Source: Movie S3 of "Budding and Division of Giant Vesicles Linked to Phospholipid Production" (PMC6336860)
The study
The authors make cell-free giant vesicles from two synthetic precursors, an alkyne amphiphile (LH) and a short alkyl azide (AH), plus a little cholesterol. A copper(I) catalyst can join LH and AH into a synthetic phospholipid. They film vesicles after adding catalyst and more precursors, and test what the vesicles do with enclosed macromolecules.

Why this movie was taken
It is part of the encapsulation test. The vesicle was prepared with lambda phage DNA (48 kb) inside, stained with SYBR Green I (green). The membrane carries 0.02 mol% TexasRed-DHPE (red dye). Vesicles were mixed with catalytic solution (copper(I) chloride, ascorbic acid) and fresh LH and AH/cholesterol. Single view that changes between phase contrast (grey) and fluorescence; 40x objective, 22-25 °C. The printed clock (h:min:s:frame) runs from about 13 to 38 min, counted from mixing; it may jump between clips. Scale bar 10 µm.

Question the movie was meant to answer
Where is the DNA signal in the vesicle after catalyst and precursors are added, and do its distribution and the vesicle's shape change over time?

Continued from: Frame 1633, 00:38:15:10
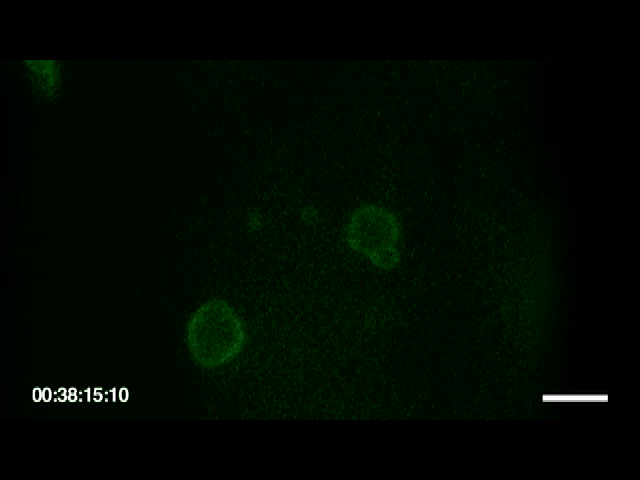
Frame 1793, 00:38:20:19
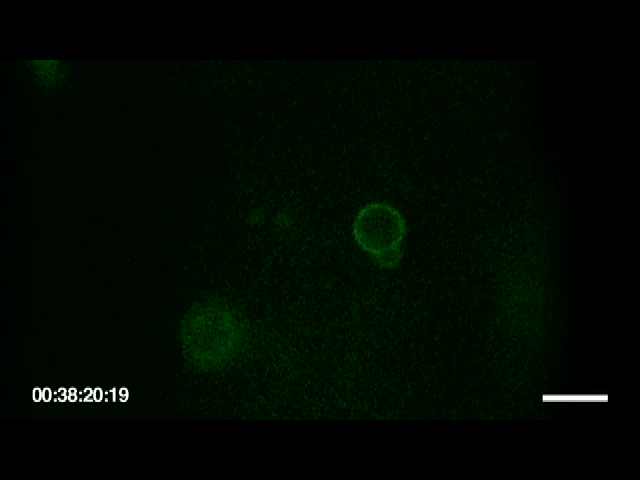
The pair stays joined for another five seconds, with SYBR Green I still concentrated at the main vesicle's boundary and weak inside, so there is no sign of leakage or division. Nearby, two small stained bodies close from about 8 to 4 µm apart, probably by free diffusion. That the companion stays in contact over the same time supports a real attachment, by adhesion or a narrow neck.

The main rim sharpens as the larger vesicle blurs, which marks a focus change. In better focus the companion is a ring 3.1 µm across whose rim is about two thirds as bright as the main one. That is still much nearer parity than the quarter seen with TexasRed-DHPE, so the companion is relatively rich in whatever binds SYBR Green I, which favours DNA at its boundary over dye in the bilayer alone.

The main rim is weaker at the contact, about 60–75% of its usual brightness, where two complete stained walls should add together. This favours a shared or opened wall, as between mother and bud, though exclusion of DNA from a tight adhesion could also dim it. The main body is unchanged in width, without measurable growth.

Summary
This cell-free vesicle encloses lambda DNA in an amphiphile membrane. Copper(I) can join LH and AH into phospholipid, and membrane area that outpaces volume could allow budding. At 13 min the vesicle was a smooth, closed sphere with an even rim. From 18:21, SYBR Green I marked mainly its boundary, with a weak interior. At 20:00 one stretch of rim had turned pale between two dark bodies. By 20:28 a stained bulge reached 1.5–2 µm beyond the rim on that flank, and at 22:00–22:06 a faint outline projected 1.6–2 µm from between two dark points. At 23:10, TexasRed-DHPE showed it as a dimmer membrane-bound companion about 3 µm across, projecting up to 2.6 µm. What is probably the same pair was still joined, at the same size, at 35:05–35:14 and 38:15–38:20, when both parts carried SYBR Green I. The main body kept a width of 7.0 µm (middle of the rim) and never divided or ruptured. The companion is probably a bud that stayed attached, although the clock gaps leave an adhering vesicle possible.

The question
The movie answers this largely. SYBR Green I stays concentrated at the vesicle's boundary (18:21–18:29, 20:25–20:31, 38:15–38:20), with no visible leak or filling of the lumen. DNA held at the inner leaflet, for instance by metal-ion bridges like those magnesium forms between nucleic acid and phosphatidylcholine (PMC3614652), would explain this; dye in the bilayer is less likely but not excluded. The shape changes from one sphere to a two-lobed pair between about 20 and 23 min, with no further growth later. Stained material appears on the projection from 20:28 and clearly on the companion at 38 min, as expected if DNA passes to a bud. No DNA was followed across the junction, and there is no catalyst-free comparison here, so transfer and the reaction's role remain inferred.

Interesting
1. The companion has about a quarter of the mother's TexasRed-DHPE but about two thirds of its SYBR Green I rim signal. Dye dissolved in the membrane should give similar ratios, so the SYBR Green I probably reports DNA at both boundaries (moderately sure; the views are 15 minutes apart and focus differs). Test: two-colour confocal imaging together with DNA-free and DNase-treated vesicles.

2. The companion is pale in phase contrast, and neither dye shows two rims adding up at the contact. Buds in this study's other movies are also paler than their mothers, and one grew while its mother shrank from about 11 to 9 µm. A bud from the outer bilayer of a many-layered mother would fit (moderate to low confidence). Test: bleach TexasRed-DHPE in the companion, look for recovery, and measure bilayer number by dye quenching.

3. The pale stretch between two dark bodies at 20:00 comes before any visible projection, and the SYBR Green I rim is brightest near one of those bodies. It may mark the future bud site, with aggregate, folds or DNA at its edges (low to moderate confidence; a bud out of focus could look similar). Test: continuous z-stacks from 13 min, with and without catalyst.

